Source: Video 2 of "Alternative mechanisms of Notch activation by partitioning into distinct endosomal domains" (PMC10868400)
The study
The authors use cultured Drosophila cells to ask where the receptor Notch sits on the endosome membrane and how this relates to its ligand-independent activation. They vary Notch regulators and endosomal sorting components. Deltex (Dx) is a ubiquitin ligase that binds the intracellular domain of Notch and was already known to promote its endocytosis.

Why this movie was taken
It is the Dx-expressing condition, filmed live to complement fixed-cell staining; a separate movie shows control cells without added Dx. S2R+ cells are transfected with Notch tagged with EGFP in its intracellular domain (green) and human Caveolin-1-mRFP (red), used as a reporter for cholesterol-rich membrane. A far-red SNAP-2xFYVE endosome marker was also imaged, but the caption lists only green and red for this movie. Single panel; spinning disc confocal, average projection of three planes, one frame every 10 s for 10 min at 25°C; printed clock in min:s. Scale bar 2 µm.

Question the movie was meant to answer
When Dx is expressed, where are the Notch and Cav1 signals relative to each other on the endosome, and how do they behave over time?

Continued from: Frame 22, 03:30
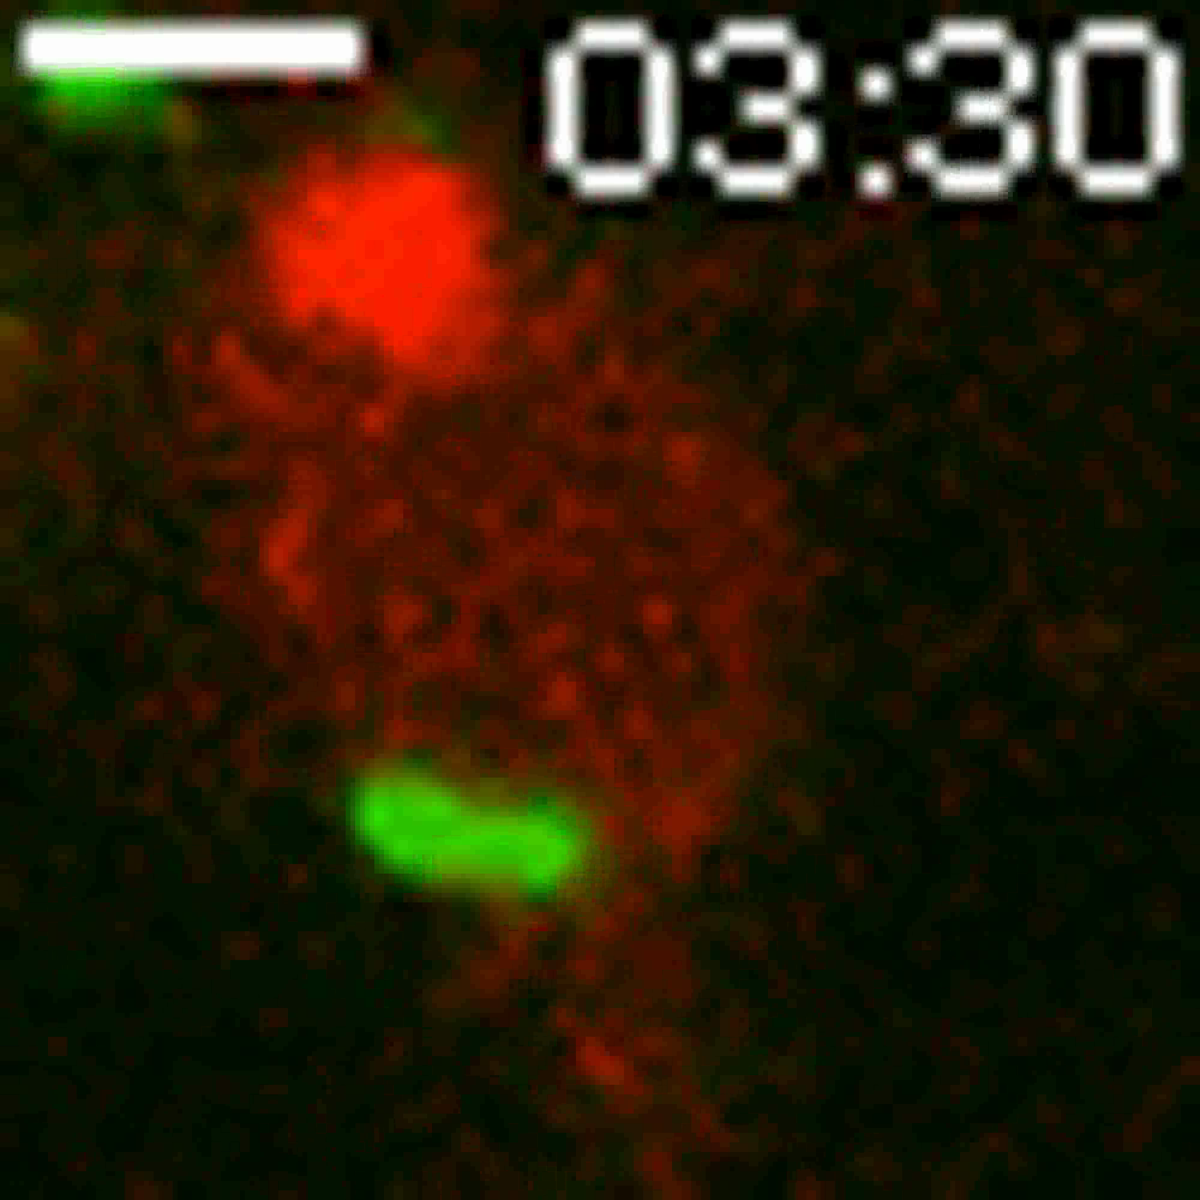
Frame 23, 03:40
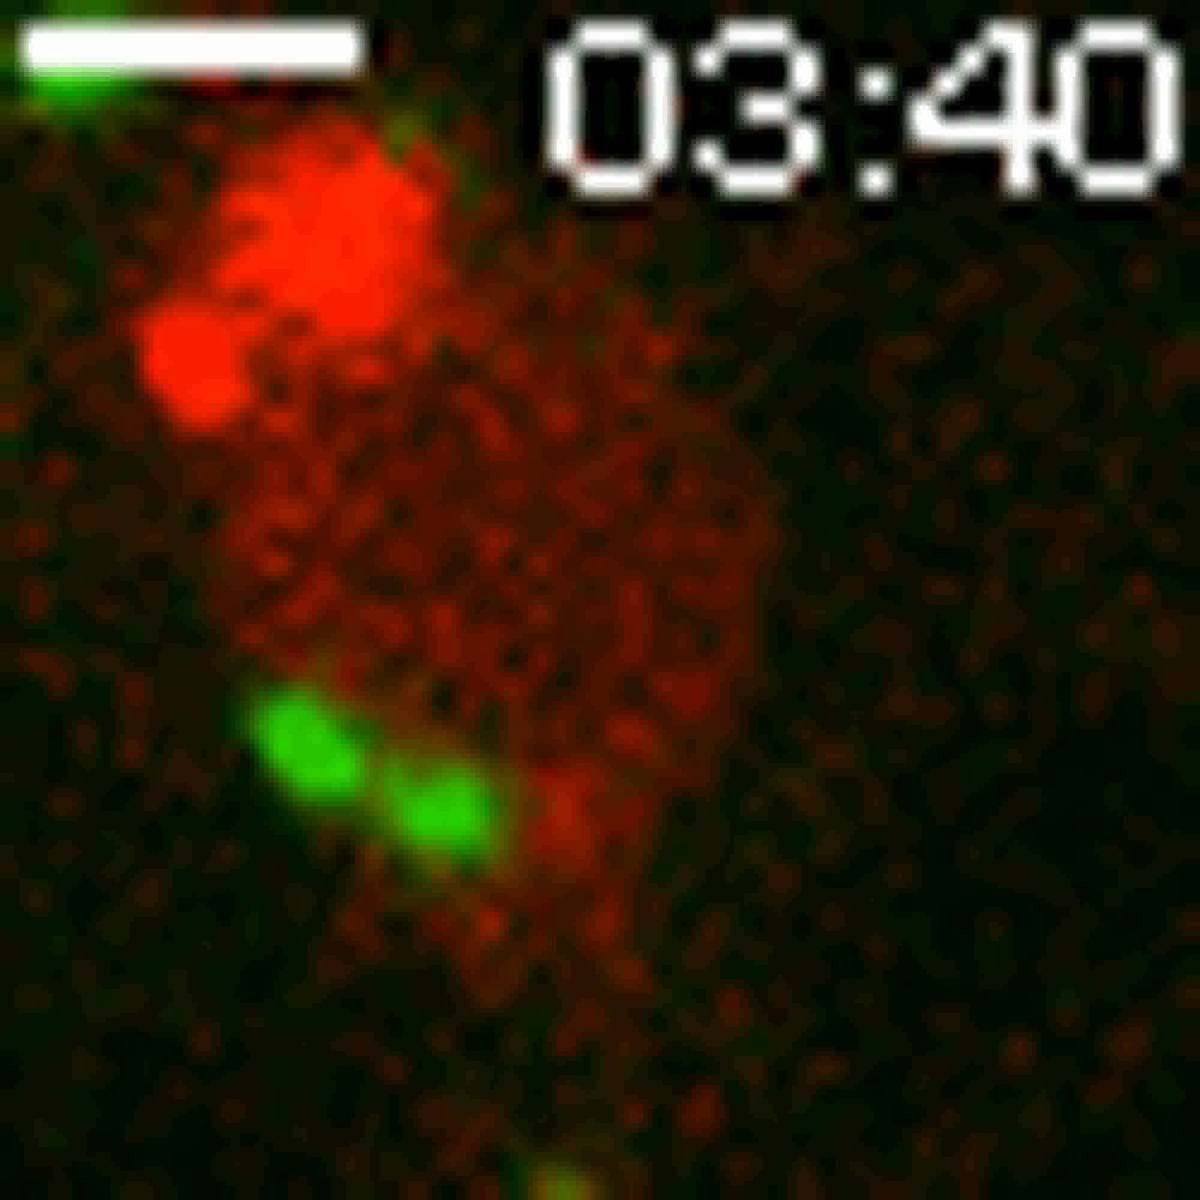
The Notch domain nearly separates into two parts while migrating along the endosome edge toward the large Cav1 mass. The shallow waist seen at 03:30 deepens into a dim gap between two compact lobes of similar brightness, spanning about 1.7 µm in all. Total Notch signal does not fall, so receptor may have drained from the neck into the lobes. Complete division is not resolved, and the lobes seen at 01:10 rejoined within 20 s.

Notch shifts about 0.6 µm while the endosome hardly moves, and the weak Cav1 patch beside one end moves about as far the same way, coming to abut Notch with little overlap. Neighbouring domains moving together fit lateral drift of that stretch of membrane or endosome rotation. The large Cav1 mass does not turn with them and shifts slightly in the opposite sense, so rotation fits only if the mass is not fixed to the turning membrane.

At the far pole, a bright, Notch-free Cav1 body about 0.6 µm across appears beside the large mass. The mass does not shrink noticeably, so a carrier arriving or entering focus is likelier than one budding from it.

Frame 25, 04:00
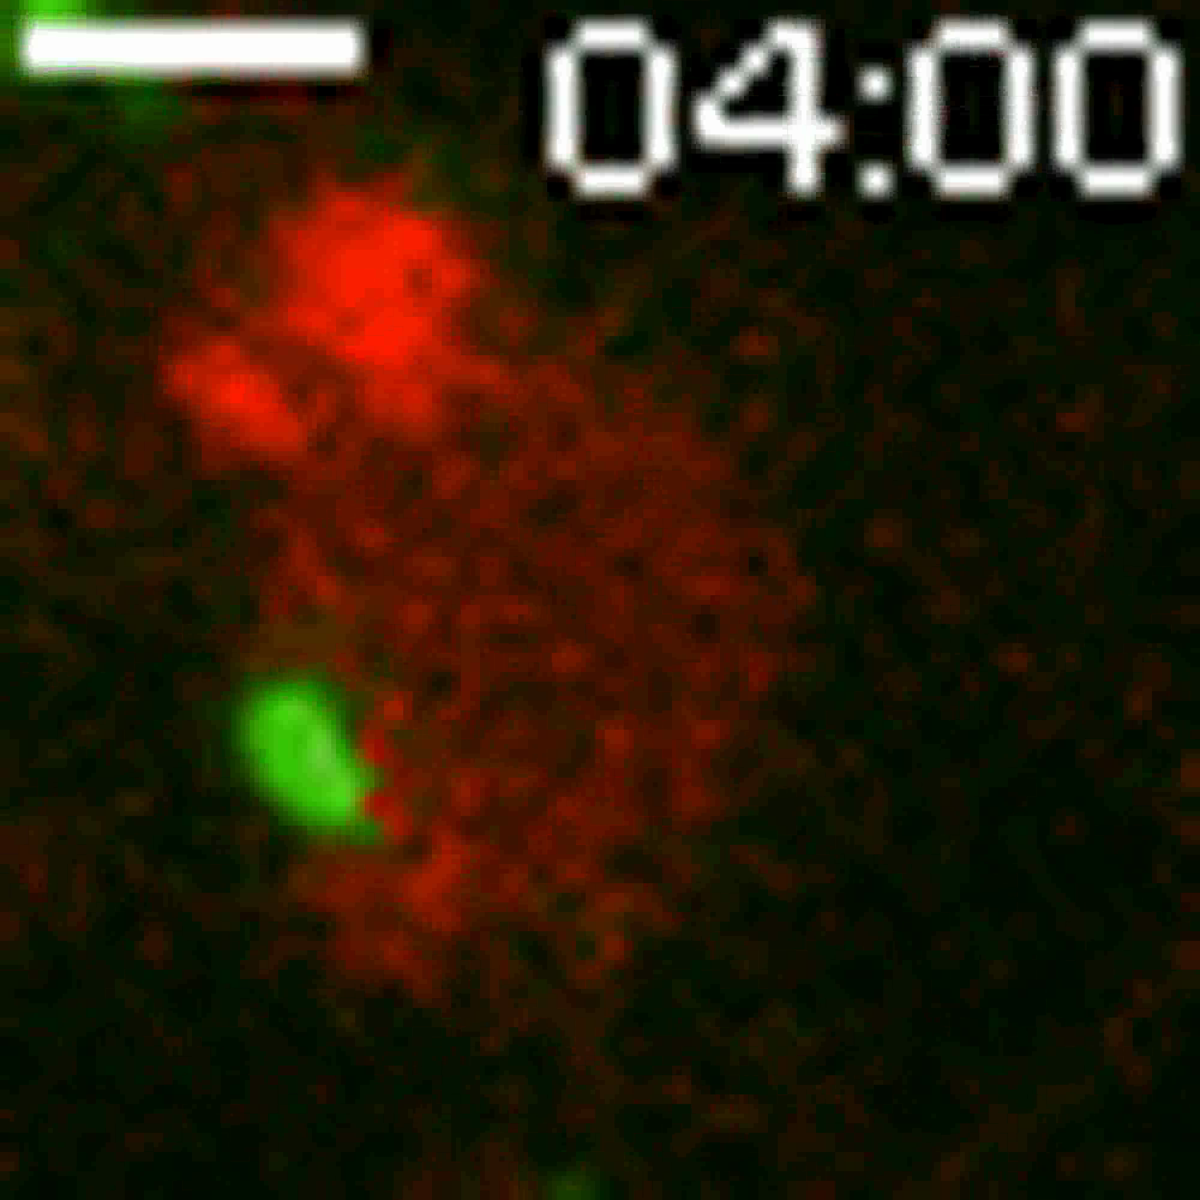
The Notch domain contracts to one compact lobe and continues its migration round the endosome toward the large Cav1 mass. The endosome moves about 0.3 µm or more past Notch, which stays nearly still in the cell, so Notch ends up roughly 0.8 µm farther along the rim than at 03:40. This relative movement could be lateral drift of Notch in the membrane or the endosome turning beneath it.

The gap seen at 03:40 fills by 03:50, and by 04:00 Notch forms a single oval about 1 µm long, down from about 1.7 µm. The surviving lobe is the one farther from the weak Cav1 patch. Filling of the gap favours one connected, fluid domain, but total Notch signal falls by about a third while the surviving lobe hardly brightens, so much of the other lobe probably tilted or left focus rather than pooling into it.

Weak Cav1 signal now lies against the oval's inner face and along the stretch Notch vacated. Cav1 membrane may have moved in, or pre-existing Cav1 may have been uncovered; slight overlap remains.

At the far pole, the smaller Cav1 body briefly touches the large mass at 03:50, then stands apart by 04:00, so stable fusion is not evident. Both dim as they shift roughly with the endosome.

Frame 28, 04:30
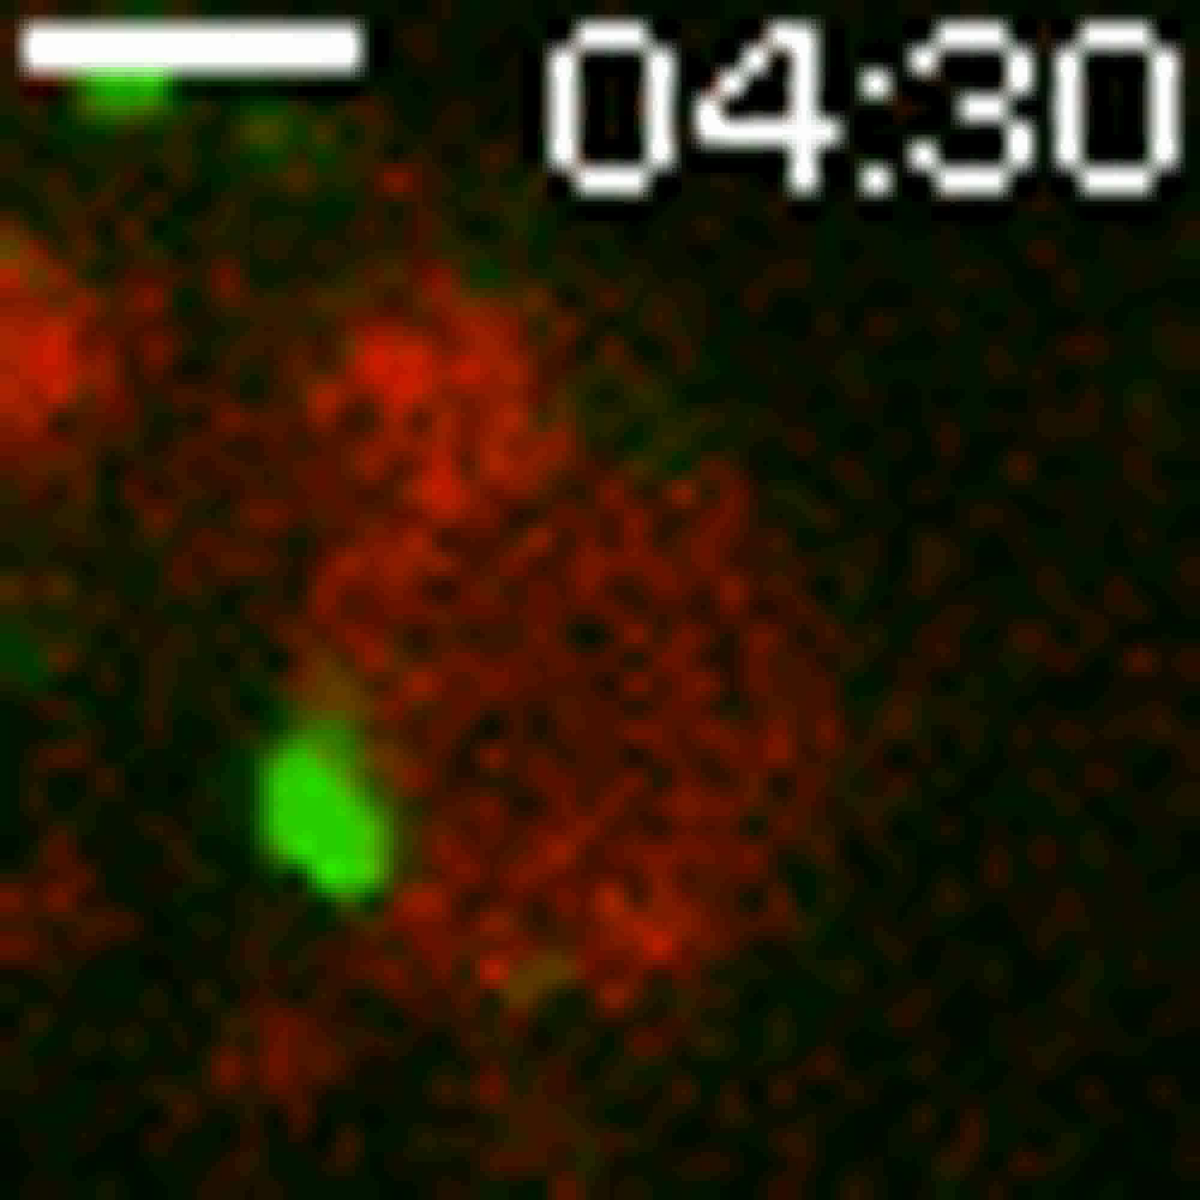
The Notch domain stays compact while Cav1 membrane on both sides of it rearranges. Notch remains an oval about 1.2 µm long and shifts about 0.3 µm, roughly with the endosome, so it is mainly carried along this time. At 04:10 and 04:20 a dim Notch shoulder overlaps weak Cav1 at its inner side; by 04:30 only a faint overlap remains and the main domain is brighter. Receptor may have drawn back in, or the patch may have tilted.

The smaller Cav1 body moves along the endosome's side toward Notch, then spreads into a broken trail reaching it at 04:20. That trail fades by 04:30 without rebuilding a bright cap. The large mass also dims and breaks up against the pole; dispersal into the endosome or defocus is possible, but fusion is not shown.

Beyond Notch's other end, weak Cav1 extends outward and appears as a detached spot by 04:30, so this material was probably a tethered carrier or protrusion rather than a fixed border.

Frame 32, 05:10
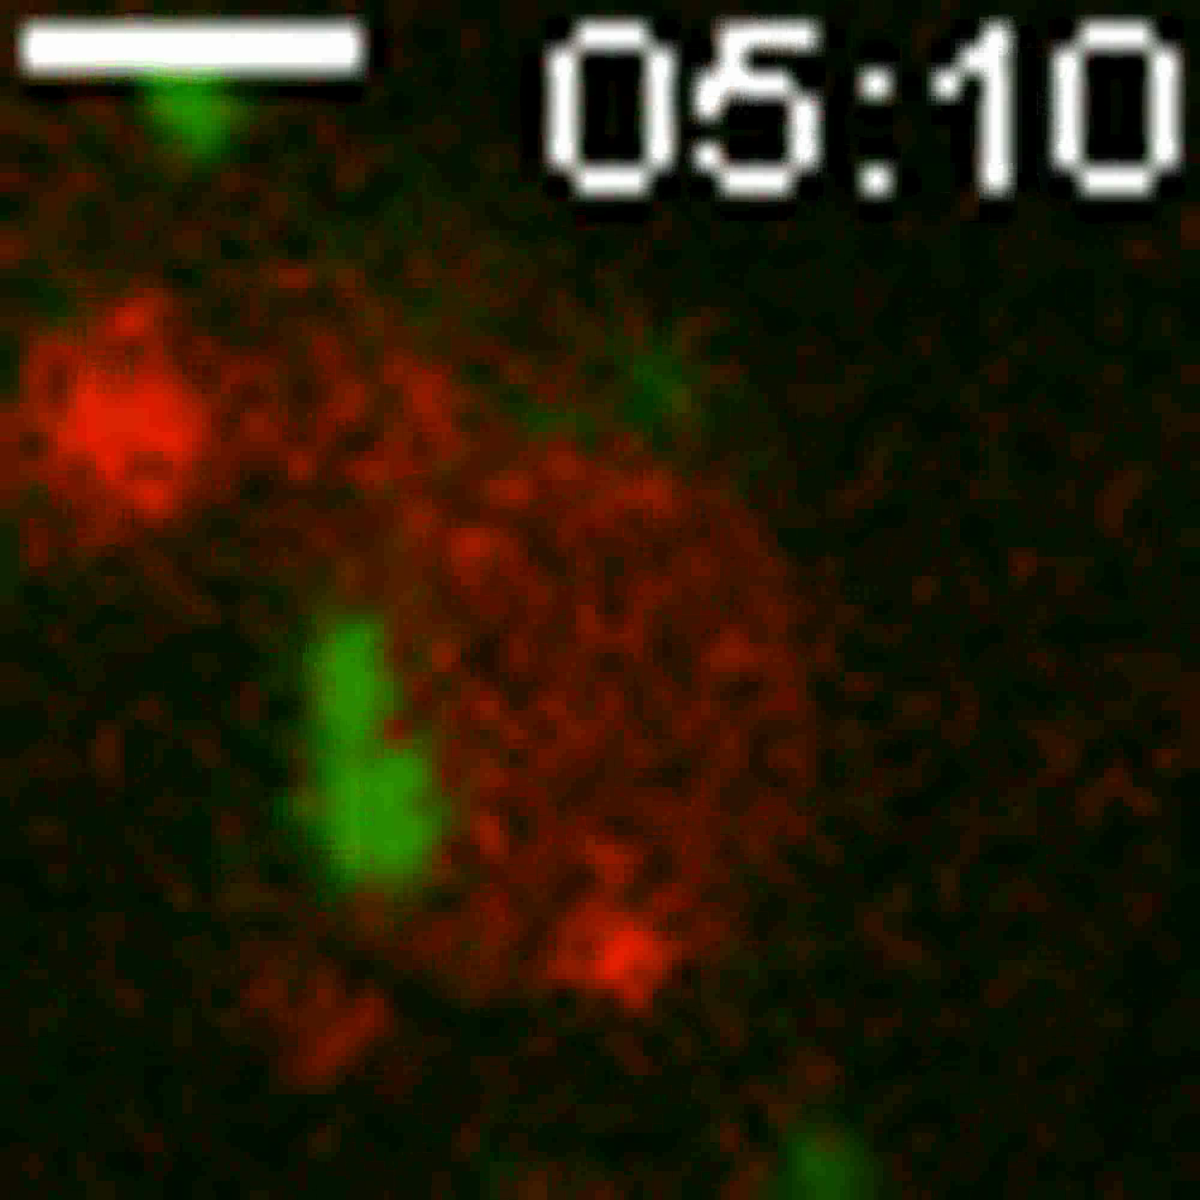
The Notch domain spreads along the endosome edge toward the large Cav1 mass, then partly draws back. A dimmer Notch extension emerges from the compact oval at 04:40, narrowly joined to it, and its tip overlaps Cav1 at 04:50. By 05:00 the oval has become a thin band about 2 µm long with brighter ends, its centre about 0.7 µm nearer the mass along the rim. Total Notch signal barely changes from 04:30 to 05:00 while the oval dims, so receptor probably flowed out of the main lobe into the extension. By 05:10 the band is about 1.7 µm long, with a thick lobe and a narrower arm. Its lower brightness suggests some defocus, and endosome tilt could contribute to the shape change. Cav1 overlap in the extension and mid-band is transient, so segregation is incomplete while Notch spreads but returns afterward.

Cav1 concentrates elsewhere on the rim: a diffuse patch near the pole opposite the large mass condenses into a compact, nearly Notch-free spot by 05:10, as expected of cholesterol-rich membrane coalescing, although a carrier could have docked. The large mass fades, while a separate Cav1 body moves closer without visibly fusing.

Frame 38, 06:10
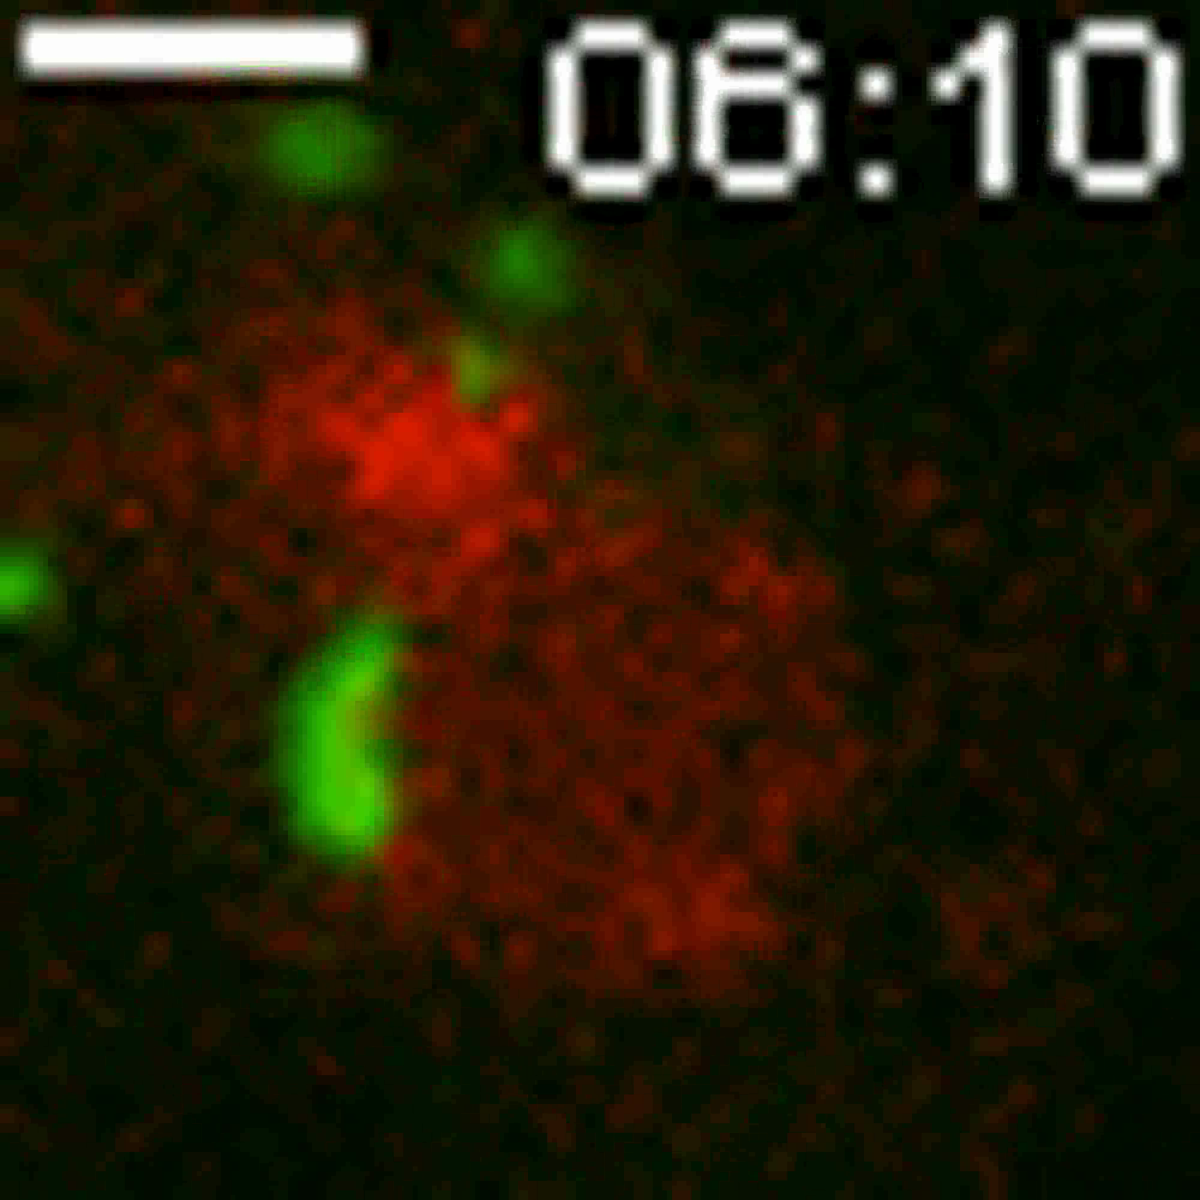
The Notch domain consolidates into a curved band that stays on the endosome edge while Cav1 membrane around it is reorganised. The thick lobe and narrow arm briefly look uneven at 05:40, with Cav1 overlapping the thicker lobe. They then even out into a slanted band, and by 06:10 Notch is a brighter crescent about 1.4 µm long, curving with the rim. This third evening-out again suggests receptor mobile within one domain, although better focus could explain the brightening. Weak Cav1 in the crescent's hollow shows that separation is still incomplete.

The separate Cav1 body moves closer and stays bright until 05:30, then gives way to diffuse signal bridging to the endosome. By 06:10 a compact mass lies against the endosome near one end of Notch, at the same site the large mass occupied before it faded. It is probably that mass returning to focus, as weak Cav1 persisted there, although the separate body may have docked and contributed; fusion is not shown. The rim Cav1 spot shifts along the edge by 05:40 and fades while Notch holds its place, so the endosome is not simply turning as a rigid whole, or the spot is only loosely attached. A small Notch punctum overlaps the new mass's outer edge, perhaps by projection.

